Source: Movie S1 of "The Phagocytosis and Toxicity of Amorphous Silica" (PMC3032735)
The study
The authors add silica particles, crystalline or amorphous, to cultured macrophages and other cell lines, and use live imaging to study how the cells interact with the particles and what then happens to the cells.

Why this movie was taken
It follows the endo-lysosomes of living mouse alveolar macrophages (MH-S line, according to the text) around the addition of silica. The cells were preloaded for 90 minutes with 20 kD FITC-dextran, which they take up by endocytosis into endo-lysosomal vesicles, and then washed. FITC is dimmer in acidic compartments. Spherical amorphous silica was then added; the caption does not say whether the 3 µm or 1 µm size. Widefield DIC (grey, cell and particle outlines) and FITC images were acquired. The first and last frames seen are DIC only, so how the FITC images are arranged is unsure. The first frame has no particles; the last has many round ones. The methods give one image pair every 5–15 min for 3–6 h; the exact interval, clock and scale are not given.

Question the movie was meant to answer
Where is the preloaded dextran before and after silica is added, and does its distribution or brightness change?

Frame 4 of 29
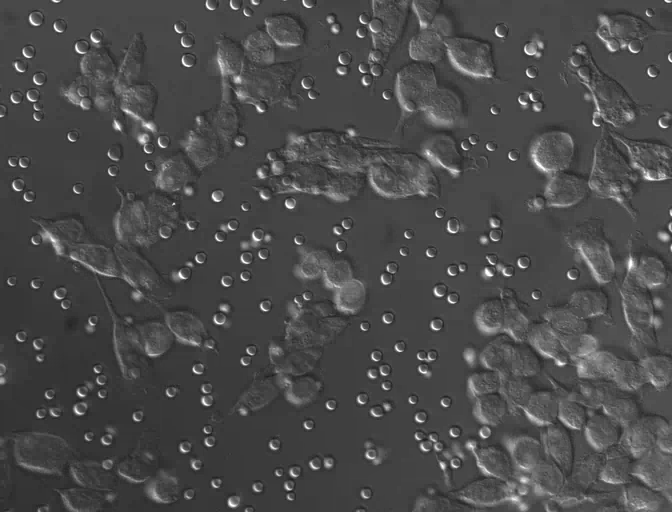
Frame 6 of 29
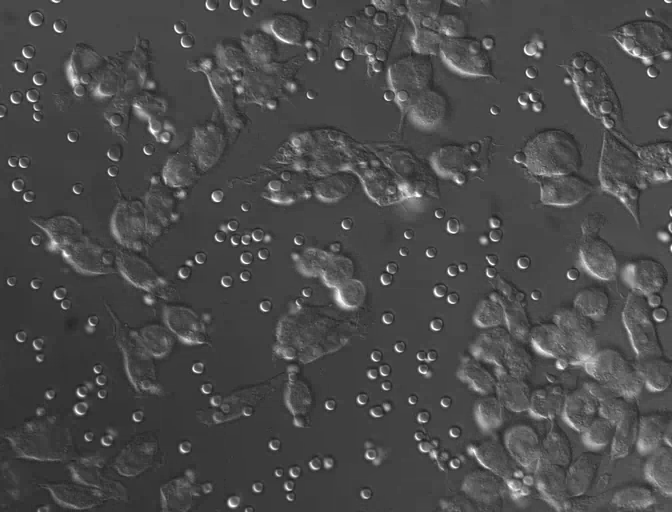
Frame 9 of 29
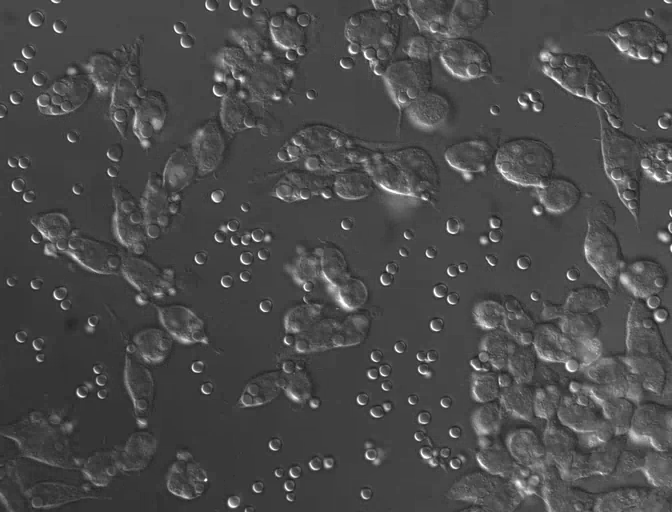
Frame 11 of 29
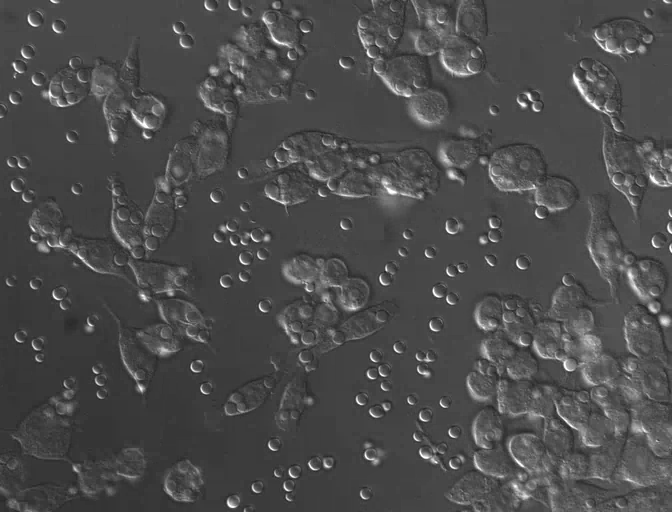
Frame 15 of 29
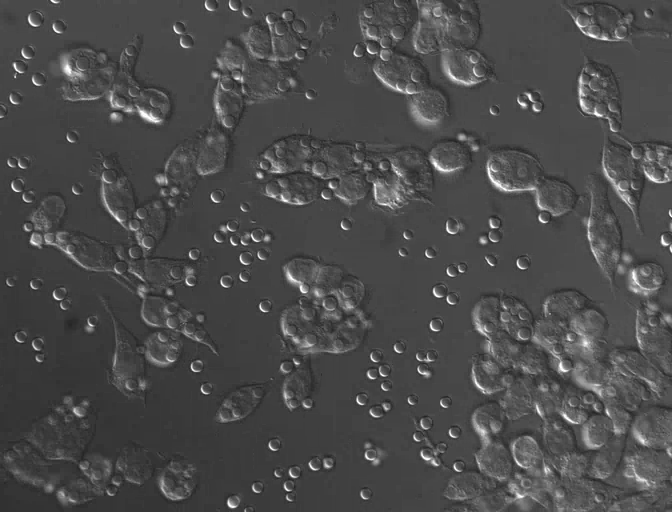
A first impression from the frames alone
Free spheres tighten into a rosette on a thread apparently left by a cell. Seen: a thin process from the cluster edge precedes the thread; the spheres along it become a compact star-like group, while most free spheres elsewhere keep their places. Earlier tracking in the notes found the mean distance from the group's centre falling from about 1.3 to 0.8 sphere diameters over frames 9-29. Inference: a retraction fibre or detached cell fragment binds silica and stays elastic or contractile, so a macrophage could gather particles through material it left behind. A still-attached fibre too thin to resolve, or passive elastic recoil, could also do this.

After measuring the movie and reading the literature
Silica beads bunch together on a thread
In one event in one movie, five silica beads on or beside a thin thread near a macrophage cluster drew into a tight knot while nearby loose beads stayed put, but whether the thread was cut off from living cells or pulled by them is untested.

What cannot be tested comes first. This file is DIC only, with no membrane or actin label, no cutting of the thread and no frame interval, so neither the nature of the thread nor what pulls can be shown. It is one event, five spheres, in one of three movies.

Macrophages reach for particles with thin processes, so beads on a thread beside a cluster are expected. The question is whether they gather, and whether the thread acts alone.

The gathering is real. The five spheres close from about 1.35 to about 1.0 diameters from their common centre between frames 9 and 22, by both measures; 46 overlapping control sets of free spheres change by no more than 0.06. Later tightening, to 0.84 by hand and 0.92 by template, is less certain because overlapping spheres track poorly. Three of the five spheres move, from opposite sides; two hardly move. The first reader's start at frame 4 is wrong: in frames 4-9 some spheres slide along the thread instead. A sixth sphere leaves for the cluster edge.

Whether the thread was left behind is unsettled. A process projects from the cluster-edge cell before silica, and in frame 4 a thick thread runs to that cell by eye. I ran a link test against a nearby cell edge with no thread. The path from rosette to cells beats this control in 23 of 26 frames, but exceeds its highest value in only 5. Against a lasting link, the path is at bare-ground level in frames 27-28, and hardly above control in 17-19, when one sphere makes its largest step.

In Movie S2 one clump on bare ground keeps its size and one sphere with a fine tail stays put. No second rosette was found in 0 of 2 other movies, but the search was partial.

My reading is a filopodium or retraction fibre linked now and then to living cells (50%). A detached contractile remnant (20%) and passive slackening (20%) remain open; the rest is artefact or an unseen cause.

The source paper's text does not mention it, nor do the figures I opened, including Fig 5 for this experiment. The nearest paper opened shows protrusions that catch beads and retract them to the cell; particles also travel along such fibres. What is left as new is that several beads close up on the thread itself, once. That is a modest new case of a known kind. Actin and membrane labels, with the thread cut at its base, would decide it.

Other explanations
(a) Detached, still contractile cell remnant; about 20%. For: convergence from both sides; bridge absent in frames 27-28 and not above control in 17-19; bright material mid-thread ends as a blob at about (431,443), which could also be a small sphere. Against: bridges in other frames; no label. (b) Passive slackening or recoil of an adhesive fibre, perhaps as F was pulled off; about 20%. For: A starts to move about when F leaves (frames 13-15). Against: movement goes on for many frames; interval unknown. (c) Drift, focus, chance clumping or riding-up of spheres as the whole cause; about 5%. Against: 46 control sets flat, other clumps unchanged. Height change may exaggerate the late fall. (d) An unseen cell process or other cause; about 5%.

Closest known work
Nearest, PMC6032007 (opened): thin protrusions of RBL-2H3 cells attach to beads and retract them to the cell; it also cites macrophage extensions that tether targets. Left as new: several beads closing up on the thread itself, away from the cell body, seen once. PMC2518865 (opened): virus moves along filopodia and retraction fibres by actin flow, towards the cell; particles far smaller. PMC13578904 (opened): tubes pulled from axons pull beads without myosin II; tubes attached to the axon. PMC6750930 (opened): macrophages leave membrane fragments on the substrate; no contraction of remnants in the passages read. PMC6689027 (abstract only): pulling on filopodia with beads. My searches returned no report of a rosette on a cell thread.

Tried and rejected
Stage drift: K1 and K2 move no more than about 1 px. General clumping of free spheres: 46 sets flat; clumps unchanged in S1 and S2. Transport of all spheres to the cell: rejected. A check column-contrast test and a check row test of a link: set aside as weak, since empty-ground references lack cell halo; replaced by the path test with a no-thread control to a cell edge and a touching-sphere positive (8.0-11.9), which gave a mixed answer. S2 region in a check: no second thread.

